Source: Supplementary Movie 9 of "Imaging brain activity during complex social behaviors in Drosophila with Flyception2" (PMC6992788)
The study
The authors built a system that follows a freely walking fly with moving mirrors and images its brain through a window in the head. They use it on adult male Drosophila with females.

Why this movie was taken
It records P1 neurons (a male-specific, fruitless-expressing cluster) in a virgin male during courtship of a female. P1a-Gal4 drives GCaMP6s (green channel, brighter when calcium rises) and myr-tdTomato (red channel, calcium-independent reference). Panels, left to right: whole arena (44 x 40 mm; blue dot male, red dot female); close view of the male's head, where three bright spots are reflective 30 µm beads on the window coverslip; tdTomato; GCaMP6s; tdTomato overlaid with the GCaMP6s/tdTomato ratio in rainbow pseudocolour over the segmented neurons. Head views are rotated and shifted by software so the male faces down. A slashed-o marks frames excluded for poor image quality. Fluorescence was recorded at 50 Hz; playback speed is not given, and no clock or scale bar is visible.

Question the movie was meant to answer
How, if at all, does the P1 calcium signal on each side of the brain relate to what the male and female are doing?

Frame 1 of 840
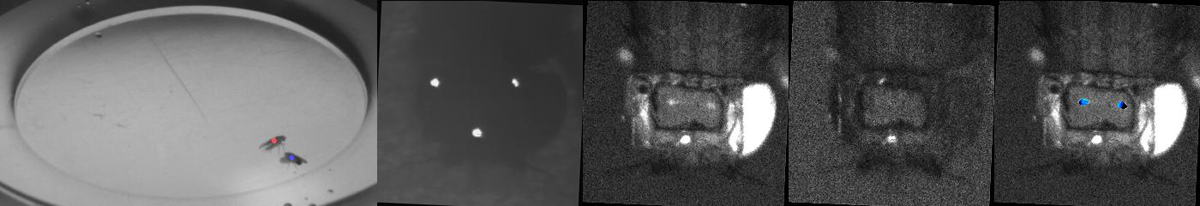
P1 neurons are a male-specific, fruitless-expressing cluster present on both sides of the brain. In other studies they combine chemical cues gathered when a male taps a female with visual and other sensory input, and their activation promotes a lasting courtship state that includes chasing and wing song. Here P1a-Gal4 labels them with GCaMP6s, which brightens as calcium rises during activity, and with membrane-bound tdTomato, which does not. Dividing one by the other helps separate calcium changes from head movement and focus shifts. The experiment asks whether the two sides' P1 signals rise together or separately as the pair approach, touch, chase or part.

The virgin male is already courting, probably with song: a pale, blade-like wing stands forward beside his head while the female is within about a body length, near the arena's edge. No contact is visible. His P1 processes appear as two small tdTomato spots, one per hemisphere, inside the head window, while GCaMP6s barely rises above the surrounding tissue. Both ratios sit near the low end of the scale, suggesting little P1 calcium despite her proximity and his raised wing. Activity before filming may have set the state that he is expressing. One side reads lower, but a single noisy frame cannot establish a real left-right difference. The intense signal beside the window lies outside the segmented neurons, probably at the eye.

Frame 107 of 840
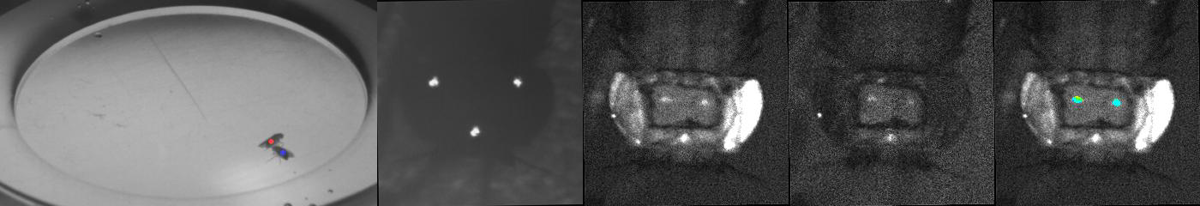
P1 neurons on both sides of the male's brain raise their calcium only after he reaches the female, although he has a wing out well before that. He turns in with one wing held toward her, swaps briefly to the other wing, then returns to the first as the two bodies overlap. This is probably song with a change of wing. Both ratios stay low through the approach and the first swap. They start to climb as the bodies meet, and the stronger hemisphere goes on to more than half of the display scale while the other roughly doubles to about a quarter. The wing folds near the end, and the stronger side eases part of the way.

Because the rise follows close contact rather than sight of her or the start of wing extension, a chemical or touch cue probably contributes. In other studies, leg neurons that detect female pheromones excite P1 (PMC4695383). A thin process crossing in front of his head may be a leg, but I cannot confirm tapping. Some of the peak falls in soft focus, yet the later sharp frames still show both ratios raised with tdTomato spots intact, supporting a real increase; GCaMP6s's slow decay could prolong it. The side difference now persists, though unequal depth or background could exaggerate it.

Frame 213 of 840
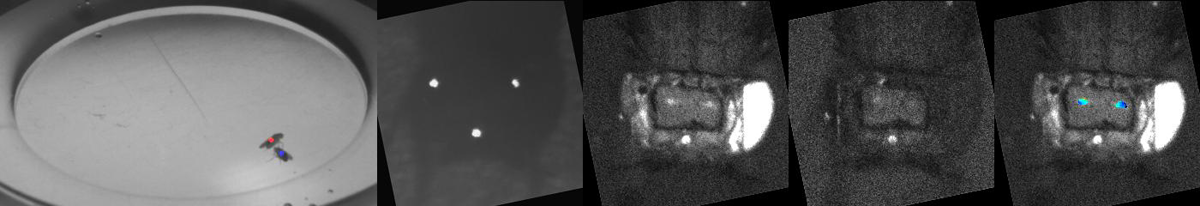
P1 calcium now declines on both sides while the male stays almost motionless beside the female with both wings folded. The more active hemisphere recovers from its dip and holds a high GCaMP6s/tdTomato ratio until about two-fifths of the way through this stretch, then falls steadily toward the low-to-middle range. The other hemisphere slips from moderate to low over the later part. Both tdTomato spots remain visible in steady focus, so the decline probably reflects less calcium rather than loss of the neurons from view.

The raised calcium therefore outlasts the wing extension, then fades although she is still next to him. Being near her is not enough to keep P1 at its peak. The input that drove the earlier rise, perhaps a brief contact cue, has probably weakened or adapted, and GCaMP6s would trail the actual drop in firing. The male makes only a small turn, with no chase or retreat; taps remain unresolved. In other studies courtship drive can outlast P1 activity through downstream neurons, so falling calcium need not mean lost interest. The shared decline suggests common input despite unequal amplitudes.

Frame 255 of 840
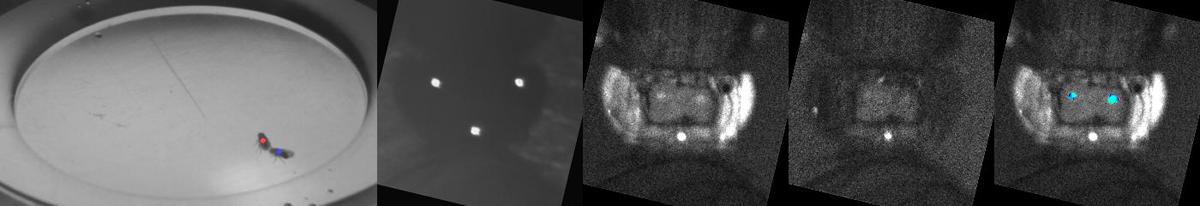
P1 calcium in the more active hemisphere stays low-to-moderate and may rise briefly before dropping back, while the other side stays mostly low to moderate. The female pivots beside the male, and he turns with her over a short distance until his head is close behind the tip of her abdomen. A curved outline in front of his head is probably her body. His wings stay folded back, so he follows her turn without visible wing extension; tapping cannot be resolved.

The short bump in one hemisphere coincides with this reorientation, so a changing view of her or a fresh contact cue may have recruited P1 unevenly, but it is little larger than the frame-to-frame scatter. It does not last, which supports the earlier view that proximity alone is not enough to hold P1 at its peak. His orienting while calcium is modest suggests that close-range tracking does not need strong P1 activity at each moment.

By the end the side difference has disappeared or slightly reversed. His head also tilts, exposing the two eyes more evenly, and the stronger side's tdTomato spot loses contrast, so changed depth or background could contribute; the reversal is not convincing.

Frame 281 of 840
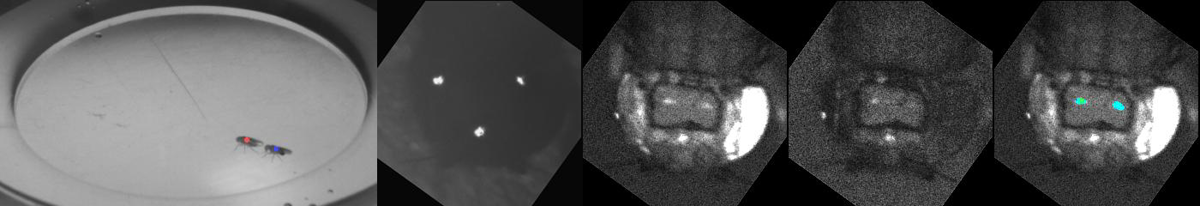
P1 calcium rises modestly in the usually stronger hemisphere just as the male loses contact with the female's rear. She swings round until the pair stand head to tail, and his head reaches the tip of her abdomen and stays there while something, probably her wings or abdomen, cuts off the lower eye margins. She then walks off by roughly 2 mm. He steps about half as far after her, and his wings part briefly as they separate, too slightly and shortly to call song. Only after that does the ratio climb from low to about a third of the display scale, with a faint GCaMP6s spot emerging as the gap widens.

The order fits a contact or chemical cue from her rear, although her motion away could be an equally good visual trigger. Tapping and licking remain unresolved. The other hemisphere stays at low-to-middle with no clear change, so recruitment looks unequal. His head tilts again and the tdTomato spot on the stronger side sharpens along with GCaMP6s, so part of the brighter spot is optical, and the apparent reversal in the last note was probably optical too. The ratio still rises, which favours some real calcium increase.

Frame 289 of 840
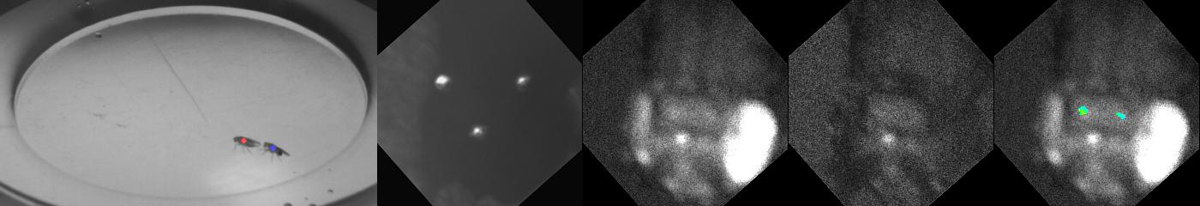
P1 calcium in the more active hemisphere stays raised and may still be edging up as the male swings his body a little more into line behind the female. Its ratio holds in the middle range, slightly higher than before while focus is still usable, whereas the other hemisphere remains low, dips a little, then returns to low-to-middle. The pair barely advance and his wings trail folded, so this is an orienting adjustment rather than a chase or a visible song bout.

The raised side has thus outlasted the moment when his head met her rear. Slow GCaMP6s decay could sustain it after a brief cue, or her position ahead of him could be supplying continuing visual drive. The unequal recruitment persists across his turn, but by the end his head has blurred and the P1 processes in tdTomato have faded into surrounding tissue. The late uptick on the weaker side, and any last gain on the stronger one, are therefore not reliable evidence of new activity.

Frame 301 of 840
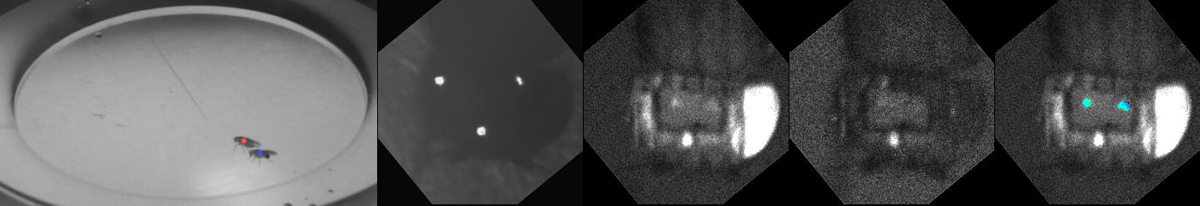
The male closes the gap and slips from behind the female to her flank, and P1 calcium shows no reliable change on either side as he does so. She hardly moves. He advances and sidesteps with his wings folded, so the pair go from head to tail to partly side by side, a positional shift seen in courting males in other studies. Tapping remains unresolved.

The stronger side's ratio reads a little lower than before, in the low-to-middle range, and the weaker side fluctuates around low. The difference is about as large as the frame-to-frame scatter. Two frames are excluded, and those that follow stay soft until the very end, when both tdTomato spots sharpen again. A small easing of P1 is possible, but loss of focus leaves it unproved.

Coming nearer therefore brings no visible new recruitment of P1. He may gain no fresh cue from her flank, or a brief response may be lost in the blurred frames, while close-range positioning continues.

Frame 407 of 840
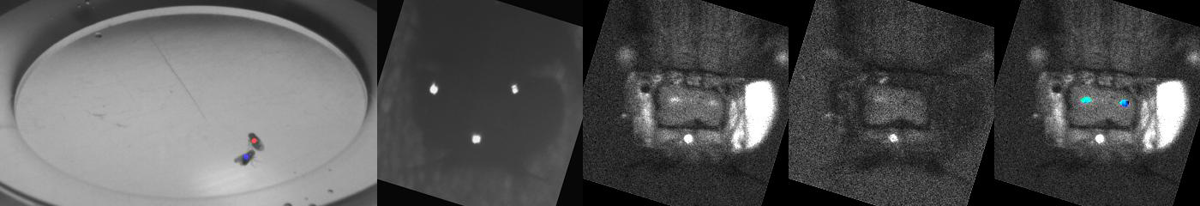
P1 calcium rises again in the more active hemisphere after the male pivots out of his side-by-side position to point toward the female's rear. During the pivot, with his head against her, he briefly puts one wing out and folds it again within about a dozen frames, probably a very short song or display. She swings round too, and the pair then stay almost still at close range. His ratio on that side wavers between low and middle through the turn and the wing extension. It climbs only once the wing is folded and he has settled, peaks near half of the display scale, then drops back to low-to-middle. The other hemisphere stays mostly low, with one small rise, and ends lower.

Contact during the pivot, or facing her rear at close range, may have restored drive that was weaker at her flank. The rise follows the wing movement rather than leading it, though GCaMP6s lag could narrow that gap. The drop comes without any obvious change in posture, so the drive is again transient, perhaps from intermittent contact or adaptation.

Focus is steady and both tdTomato processes remain visible after the turn, so motion is an unlikely cause of this one-sided rise and fall. Unequal depth or background could still exaggerate the side difference.

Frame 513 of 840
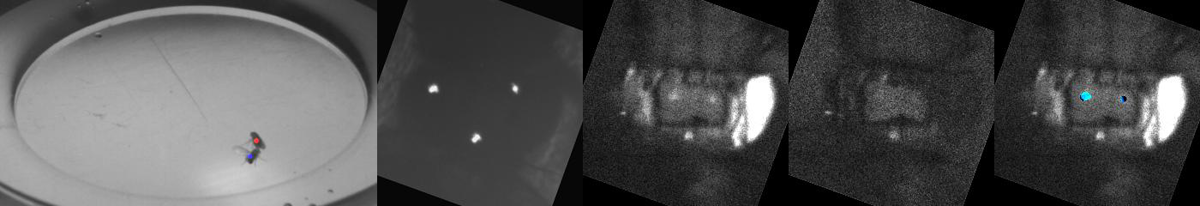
The male extends one wing and holds it out while P1 calcium stays low on both sides. The female first swings a leg out several times, perhaps fending him off or grooming. His near-folded wing then lifts away from his body about a third of the way through this stretch, swings forward and remains out to the end, consistent with a sustained bout of courtship song, though no sound is recorded. Near the end he moves forward until his head meets her rear.

The stronger hemisphere drifts from about a third to a quarter of the display scale, with a single higher frame as the wing lifts and no sustained rise before or during the extension. The weaker side falls to very low. Part of the small step down comes as tdTomato sharpens, so the safest reading is flat, low calcium. In other studies, wing extension can persist long after P1 is stimulated in solitary males (PMC4749567). The previous rise may therefore have primed this bout through downstream circuits, or the modest remaining activity may be enough. P1 calcium does not climb with the onset of the wing display, so it does not track this behaviour moment by moment. Focus softens at the end, making the last side difference less reliable.

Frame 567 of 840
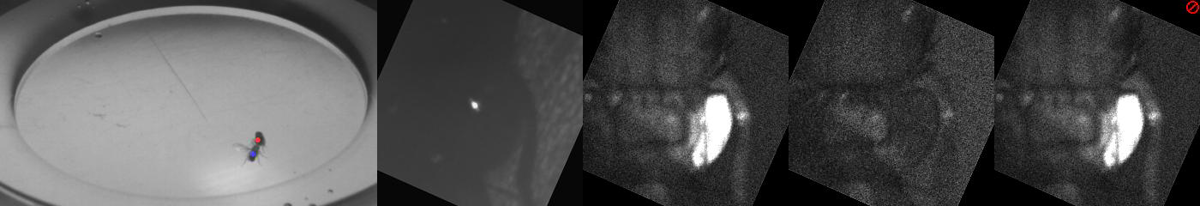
P1 calcium rises in the male's brain while he presses his head to the female's rear with one wing still out. The wing has not folded since the previous stretch, so the rise comes in the middle of a probable song bout and not at its start. A rounded form on the midline just ahead of his head becomes prominent and later fades; it is probably his extended proboscis, which would mean licking, but her abdomen or his foreleg could look similar. When scoring resumes after a short excluded run, the stronger side has roughly doubled to the middle of the display scale and the weaker side has moved from very low to low-to-middle.

Contact or taste at her rear is the most likely new input, since her nearness and his wing posture were already present while calcium was low. Blur makes single readings uncertain, especially the weaker side's peaks. One sharper frame late in the interval, however, still shows the stronger side high with its GCaMP6s spot visible, and the weaker side about twice its earlier level. The later frames are excluded as his head shifts out of alignment, so how long the rise lasts is unknown.

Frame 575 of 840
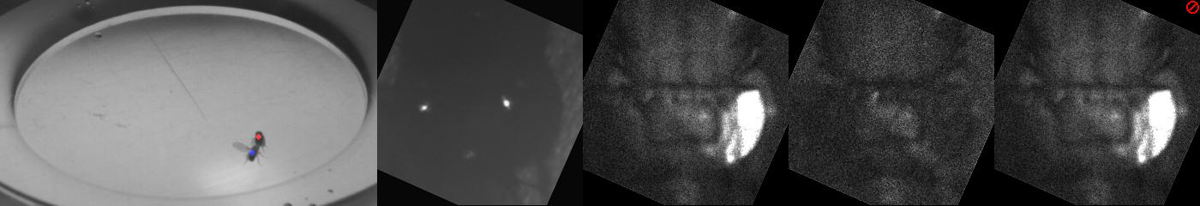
The male still holds one wing out from his side while staying close behind the female, consistent with courtship song. The blade beside him is thin and faint at first, then broader and clearer, as its angle to the light changes, and it remains out to the end, while both bodies barely move.

P1 activity cannot be read here, because every frame is excluded and no ratio is shown. His head is displaced, blurs abruptly and then returns to sharper focus, still off-centre, while his body hardly shifts, so a quick head movement or a tracking correction could explain it. The diffuse GCaMP6s glow in the head is not separable P1 signal.

Wing extension therefore continues through this gap, but whether P1 calcium accompanies it or has already fallen, leaving downstream song circuits to sustain it, remains open.

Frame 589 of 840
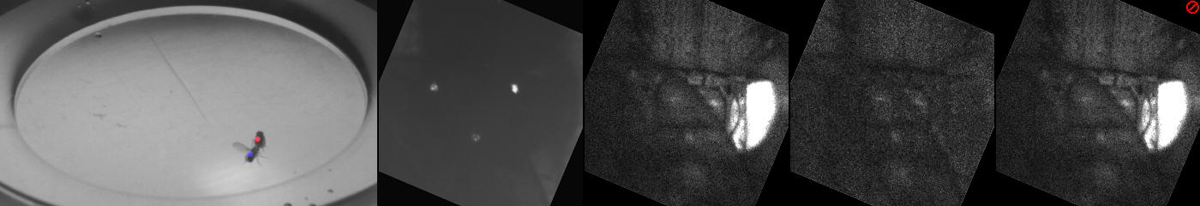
The male keeps one wing extended while standing close behind the female, consistent with a sustained bout of courtship song. The pale blade stays out throughout, and neither fly turns or steps appreciably. In other studies, downstream song circuits can maintain singing after P1 activity falls, but her steady presence in front of him could also be renewing the drive.

P1 calcium still cannot be scored because every frame is excluded. The head shifts quickly early in the interval, while his body stays put, and then settles as internal structure sharpens. Two compact tdTomato spots, probably the P1 processes, reappear on either side of the midline, with faint GCaMP6s spots at matching positions. As they emerge in both channels with the sharper view, they reflect better focus or alignment rather than renewed firing. GCaMP6s shows no strong flare on either side, but that cannot rule out moderate activity during the wing extension.

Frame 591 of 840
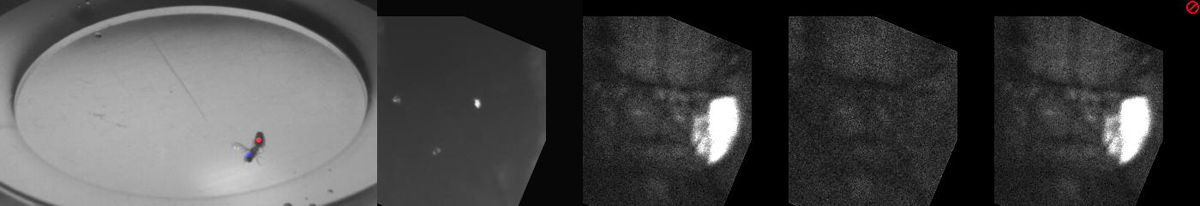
The male keeps one wing extended close behind the female, so the probable song bout continues while neither fly visibly steps or turns. The pale blade at his side may look slightly broader, but at this resolution that does not establish a new wing movement.

His head again shifts abruptly relative to the tracked view while his body stays in place. A quick head movement is possible, perhaps as he adjusts to the female just ahead, but a tracking correction would look the same. The P1 spots that had just sharpened in tdTomato blur into the surrounding tissue, and their faint GCaMP6s counterparts disappear with them. Because the calcium-independent reference is lost too, and the eye-margin structure softens as well, this reflects lost focus or alignment rather than P1 falling silent. The frame is excluded from scoring, so whether P1 activity accompanies this stretch of wing extension remains unknown.

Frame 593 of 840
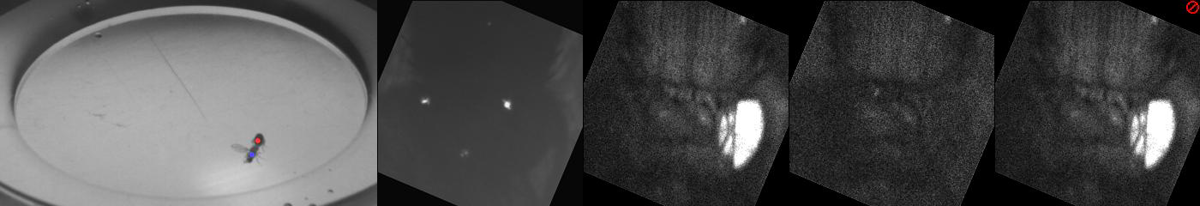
The male is probably still holding one wing out close behind the female, so the likely song bout continues. The blade beside him looks darker and slightly closer to his body than before, and a pale projection on his other side is no longer evident. The wing or a leg may have shifted, but the change is too small and poorly resolved to count as the end of song or a switch of wings. Neither fly clearly walks.

P1 neurons still cannot be scored, as the frame is excluded. His head returns toward the centre of the tracked view, and tissue detail and the structure at the eye margin sharpen together. Small patches near the brain's midline, possibly P1 processes, reappear in tdTomato, with faint GCaMP6s counterparts. Because the calcium-independent reference recovers too, this is regained focus or alignment rather than new firing. It supports the last note's reading that the P1 spots had been lost optically, not silenced.

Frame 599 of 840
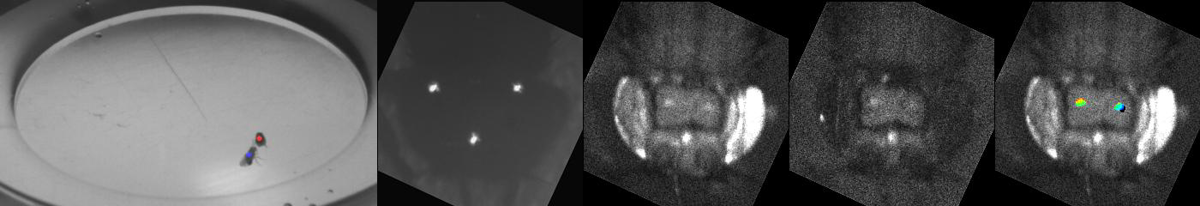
The male folds his extended wing and the probable song bout stops, while P1 calcium remains raised in one hemisphere. The blade beside him swings back and is folded within about four frames, and a small gap opens between him and the female. His head levels at the same time: both eyes come into view and all three beads become bright. This suggests that a real head tilt, more than a tracking correction, caused much of the preceding loss of signal.

Once scoring resumes, the hemisphere that has probably been more active reads middle to high, with a faint GCaMP6s spot, while the other stays mostly low and patchy. Both readings are fairly stable across the sharp frames. The wing thus closes without P1 calcium first dropping to baseline. The same bout began with P1 calcium low, so here the wing display and P1 calcium run almost opposite to each other at its start and end. Moment-to-moment song probably depends on downstream circuits or her position as well. Slow GCaMP6s decay could still hide a recent fall in firing, and P1 activity during the excluded last part of the bout remains unknown.

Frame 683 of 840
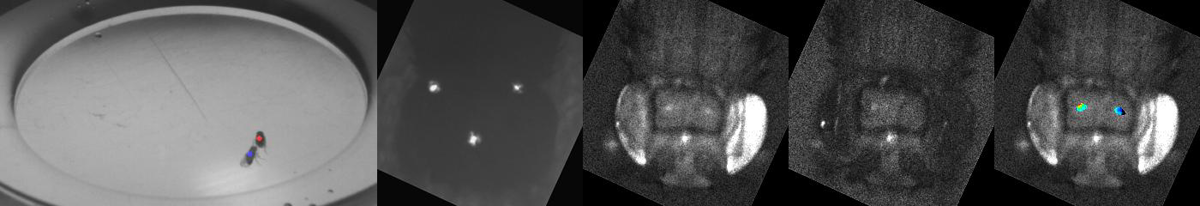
P1 calcium drifts down on both sides while the male stands almost motionless close behind the female with both wings folded. The stronger hemisphere falls from middle-to-high to mostly low-to-middle, keeping a small high-ratio patch at its edge. The weaker one is slightly higher just after a small early change in head pitch, then slides to low or very low. After that tilt, focus stays steady and both tdTomato spots remain visible, so the later decline is probably real, though the early bump on the weaker side may be optical.

The slow shared fall resembles the earlier one when he also stood beside her, wings folded, without moving. It fits P1 input fading or adapting once contact or song has ended, with GCaMP6s decay stretching the tail. Because calcium declines after the wing has closed, the raised signal in the last note may partly have been a remnant of activity during the unscored end of the bout. He still holds his place behind her, so staying close does not require strong P1 activity.

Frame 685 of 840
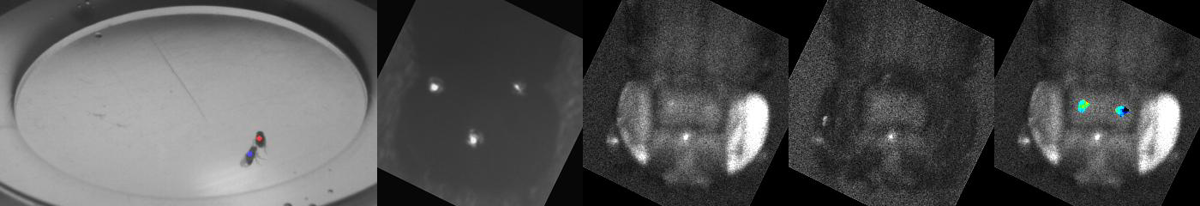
P1 calcium shows no convincing change on either side while the male holds his place close behind the female. The stronger hemisphere stays low-to-middle and the weaker one mostly low; the small gains within each patch are no larger than frame-to-frame flicker.

They also come as the fine structure of the eye margin smears and the P1 spots in tdTomato fade into surrounding tissue. Because the calcium-independent reference softens along with GCaMP6s, the slightly higher values on both sides are better explained by lost focus or motion than by renewed P1 firing. The orientation of his head view also shifts slightly while neither body visibly steps, so he may be making a small, quick head movement, perhaps to adjust to her, though a tracking correction could look similar.

Nothing here reverses the slow decline in the last note, and a new wing extension cannot be made out.

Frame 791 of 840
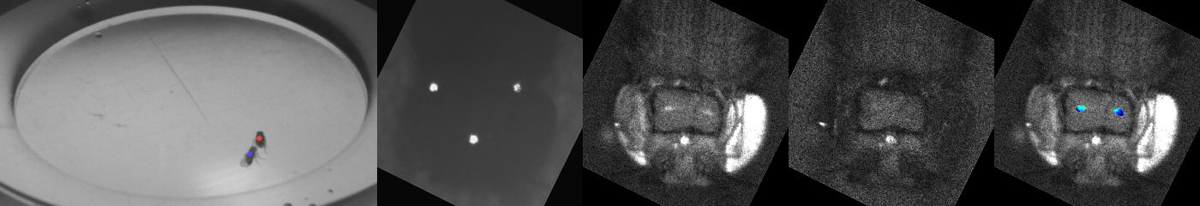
P1 neurons settle into a low, steady calcium state while the male stands nearly motionless close behind the female. The stronger hemisphere loses the middle-range patch seen when focus was soft and then holds a low to low-to-middle ratio. The weaker one stays low to very low, flickering without a trend. Once the head view sharpens, tdTomato resolves the P1 processes on both sides, yet GCaMP6s shows no matching spots above the surrounding tissue. The neurons are therefore in view but probably only weakly active, and the small gains in the last note were indeed optical.

With no clear turn, chase or wing extension, this stretch probably lacks the fresh contact or visual change that may have driven the earlier rises. The plateau also lasts well beyond the preceding decline, so slow GCaMP6s decay is unlikely to explain all of it. He still keeps his place behind her, either because courtship drive persists downstream of P1 or simply because he is resting; his stillness cannot distinguish these. A slight side difference remains, but at these low values background or depth could account for it.

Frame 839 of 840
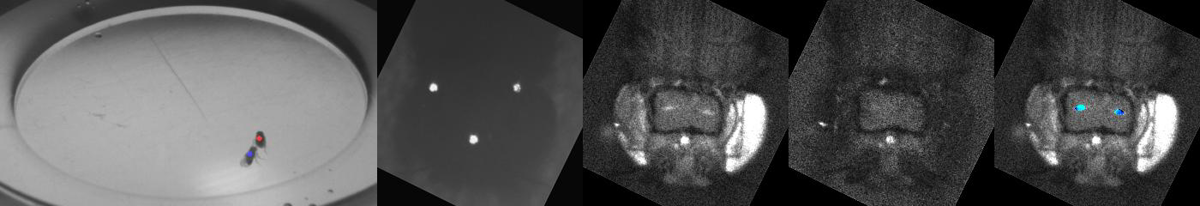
P1 neurons stay in their low, steady calcium state to the end, and the male keeps his place close behind the female without a visible step, turn or wing extension. The usually stronger hemisphere flickers between low and low-to-middle and the other between very low and low. The stronger side stays above the other in essentially every frame, so the remaining difference is small but consistent; at this level depth or background could produce it. Focus holds, and tdTomato shows both sets of processes with no clear matching GCaMP6s spots, so weak activity is a better explanation than lost view.

Across the movie, then, P1 calcium rose around moments when he overlapped, touched or had just faced the female's rear, often more on one side, and fell while he stood still beside her. It did not rise with the start of wing extension: he had a wing out with P1 low both at the beginning and early in the long later bout, and folded it with one side still raised. That fits drive by brief close-range cues rather than by her nearness or by song itself. A few events in one male, with the end of the long bout unscored, cannot establish cause or a true left-right specialisation.

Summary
P1 neurons in each hemisphere are thought, from other studies, to combine contact chemical cues with vision and to promote courtship. Here, GCaMP6s relative to tdTomato reports their calcium. The male already had a wing out at frame 1 and swapped wings as he closed in, with both sides low. Calcium rose on both sides once the bodies overlapped (about 50–95), outlasted the folding of the wing (by 107), then declined while he stood beside the female (150–213). A modest, one-sided rise followed contact of his head with her abdomen tip as she walked off (265–289), and no reliable change came as he moved to her flank (289–301). A brief wing extension during his pivot (about 331–341) was followed by another one-sided rise as he faced her rear (345–400). He then extended a wing and kept it out continuously (441–593). P1 stayed low for the first 70 frames or so of that bout, and rose on both sides after his head met her rear (scored 525–551). Most of the end of the bout was excluded. The wing folded by 597 with one side still raised; both sides drifted down (599–745) and stayed low to the end (839) while he remained close behind her. Times are frame numbers because playback speed is unknown.

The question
Partly answered. P1 calcium followed moments of close contact or facing her rear better than nearness or wing extension. It rose around body overlap (50–95), after head contact with her abdomen (275–289), after the pivot (345–400) and during renewed head contact (525–551). It was low or falling during approach with a wing out (1–47), while he stood still (150–213, 599–839) and early in the long wing extension (441–513). The two sides shared the first rise, the rise during the long bout and the slow declines, but two rises were mainly in one hemisphere. In the paper's GFP control movie of a courting male, the ratio stays nearly flat on both sides even in soft focus, so the larger rises here are unlikely to be motion artefacts. No sustained chase occurred to compare. Taps, licking and sound were unresolved, and excluded frames hid P1 late in the long bout. The movie therefore shows association in one male, not cause.

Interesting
1. The same hemisphere read higher in about 95% of scored frames, whichever wing was out. Sensory input may be lateralised, or that side may simply lie at a better depth. I am confident of the readings, less so of their biological origin. Compare her bearing with each side across many males, and remove one foreleg's tarsus or cover one eye.

2. P1 calcium fell while he kept his place beside her (150–213, 599–839). Input may adapt or need renewed contact, while downstream circuits hold him there, or he may be resting. I am fairly sure of the decline, unsure of the mechanism. Film taps at high resolution and deliver repeated controlled touches during imaging.

3. Wing extension and P1 calcium came apart: the wing was out with P1 low (1–47, 441–513), calcium rose mid-bout on contact (525–551), and the wing folded with one side raised (597). Earlier P1 activity may prime song that downstream circuits then time; in other work wing extension outlasts P1 stimulation (PMC4749567). Confidence is good for the timing, moderate for the explanation, because activity before filming is unknown and GCaMP6s is slow. Record sound with a faster indicator, and silence P1 optogenetically before and during song.

